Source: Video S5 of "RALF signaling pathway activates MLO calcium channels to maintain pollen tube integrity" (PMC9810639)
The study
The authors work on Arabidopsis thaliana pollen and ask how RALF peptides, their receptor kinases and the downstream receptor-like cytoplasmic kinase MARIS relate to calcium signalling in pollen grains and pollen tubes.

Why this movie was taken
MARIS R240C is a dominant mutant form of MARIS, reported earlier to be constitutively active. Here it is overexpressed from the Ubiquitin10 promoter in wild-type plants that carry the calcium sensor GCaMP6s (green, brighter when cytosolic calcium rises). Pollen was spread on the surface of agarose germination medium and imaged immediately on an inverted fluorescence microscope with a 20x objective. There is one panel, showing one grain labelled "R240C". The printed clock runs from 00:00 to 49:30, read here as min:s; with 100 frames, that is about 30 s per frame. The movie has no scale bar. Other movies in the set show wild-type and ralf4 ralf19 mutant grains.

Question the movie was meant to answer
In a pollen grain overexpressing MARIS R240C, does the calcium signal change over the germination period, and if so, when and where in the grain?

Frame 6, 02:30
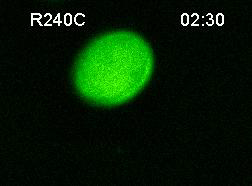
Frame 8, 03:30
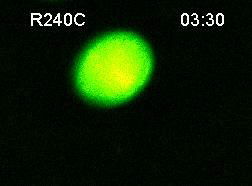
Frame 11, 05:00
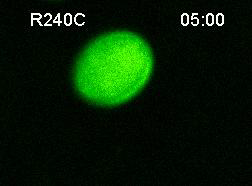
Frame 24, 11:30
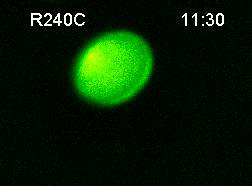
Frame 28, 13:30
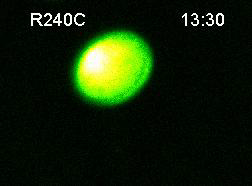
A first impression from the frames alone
A possible hidden 2-4 min rhythm runs through flares, flood and decay. Seen in frames and notes: calcium ups, re-swells or pauses fall near 01:00, 04:00, 06:00, 08:00, 10:30, 13:00-14:00, 16:00, 18:00, 22:00, 25:00, 28:00, 31:30-32:30 and 34:30-35:00. Most gaps are about 2-3.5 min, including small recoveries on the falling limb. Inference: one slow pacemaker at the patch may keep cycling while its amplitude changes, so the 'two rises plus decay' would be a damped oscillator rather than separate episodes. Other work reports repeated calcium cycles in ungerminated grains, but a rhythm persisting inside the decay would be a sharper statement. The list comes from chosen frames, and several entries are only 'holds', so chance and selection are real risks.

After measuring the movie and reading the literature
No lasting rhythm detected in pollen calcium flares
One mutant pollen grain shows several real calcium flares of changing place and size before a large calcium flood, but no regular 2–4 minute beat could be detected through the flares, the flood and its decay.

Calcium in a pollen grain about to germinate often comes in repeated bursts. The claim was that this MARIS R240C grain hides one 2–4 minute clock at a favoured patch, running through flares, flood and decay. It was not detected: 0 of 12 patch/arc tests showed it. Three limits come first. There is one R240C grain; sampling is 30 s; and the test's power in the short early stretch was not measured, so near-regular spiking before the flood remains possible.

The early flares are real. All six listed times up to 13:30 match rises, and there is another at 11:30. They do not come from one place: the brightest point is lower right at 3:30, upper right at 5:00, lower left at 6:00, and settles at the upper-left patch from about 10:30.

The late "ups" are weak. Of seven listed, only 28:00 is a clear patch-only rise, one frame long, and 35:00 is marginal. After 30 minutes the small changes in centre, far side and flanks match the arc (slope 0.84–1.05), and a calcium-silent ralf4 ralf19 grain flickers as much, which fits illumination. Between 20 and 35 minutes this fails: slopes run from 0.44 to 1.66, so the cause there is unknown.

The proposed test, on all frames after division by the arc, gave p=0.48 and 0.95 for frames 3–71, and 0.99 and 0.90 for 29–71. An added steady 8% rhythm is nearly always found, and a damped, jittered one starting at 10% in 80% of trials. Isolated nominal hits occurred away from the patch (raw centre p=0.007, centre/arc 0.035, far/arc 0.012, late arc 0.015), but among 48 ratio tests only two fall below 0.05, as chance predicts. The list matched maxima at 11 of 13 times; about 10 are expected by chance.

The one wild-type grain has no such rhythm but shows three aperture cycles about 11 minutes apart. R240C has two large rises 10 minutes apart and no third.

Source Fig. 2a gives a still and maximum values; I saw no pollen time trace or rhythm in Figs 1, 2 (upper part) or S1–S4. Irregular repeated spikes in Arabidopsis grains, with 4–10 minute periods, are described in PMC11136663. The real part is therefore familiar behaviour. What is left is irregular patch flicker in one grain, with its cause untested.

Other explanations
1. One damped 2–4 min pacemaker at the patch from flares through decay (first reader): about 0.04. For: listed gaps mean 2.8 min, CV 0.23. Against: 12 of 12 patch/arc tests null; list chosen; patch/arc maxima have mean gap 1.7, SD 0.84 min; moving bright point.
2. Quasi-regular spiking only before the flood (1:00–13:30): about 0.1. For: the reader's six early times are 2–3 min apart and are real rises. Against: adding the real 11:30 maximum gives gaps 3, 2, 2, 2.5, 1, 2; frames 3–28 p=.70 and .59; places differ. Power in this short window untested.
3. Weak (<5%) or under-sampled patch rhythm during decay: about 0.04. For: real patch-only flicker. Against: no peak. Not testable at 30 s.
4. Slow 10–11 min cycle as in the one WT grain: separate from the claim and not exclusive, about 0.1. WT acf .47 at 11 min, p=.002 (aperture/body .35, p=.042); R240C rises peak near 4:00 and 14:00 with no third near 24:00, p=.18–.88.
5. Pixel noise for early events: excluded. Focus or movement: not measured; grain outline looks fixed.

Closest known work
PMC11136663 (Pei et al. 2024; passages opened) is nearest: GCaMP6 in Arabidopsis grains every 30 s for 300 min; many small oscillations evenly spread in the cytosol, then several large ones moving to the aperture; pollen grain periods 4–10 min with large variation. Same: repeated irregular spikes before germination, diffuse then focal. Different: no MARIS R240C; longer spacing. What is left as new: only the place-changing early rises and irregular patch flicker in one R240C grain.
PMC9810639 (source; passages opened): flood, no rhythm.
PMC5694544 (passages opened): pollen TUBE calcium oscillations at about 0.04 Hz, far faster.
PMC11591785 (passages opened): RALF4 on tube tips; no grain rhythm in the passages read.
PMC4404733: search result only, not opened.

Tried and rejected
2–4 min tests on raw, arc- and far-normalised traces; a check's printout was cut at raw centre, so raw far and whole-grain windows were not all seen. ralf4 ralf19 'neighbour' region gave p=.007–.03 (4-min lag, about 2-min spectrum) at only 0.4% SD; region may include label pixels and was not relied on, but it is another sign that weak ~2-min peaks arise without calcium events. Shared flicker timing between S4 and S5: none (r=.09). 10–11 min cycle in R240C: not significant. 'Whole-grain flicker explains the late ups' was narrowed to frames 61–100 after the 41–71 slopes went against it. Injected-rhythm noise came from the same trace, so powers are approximate (15–20 trials each).

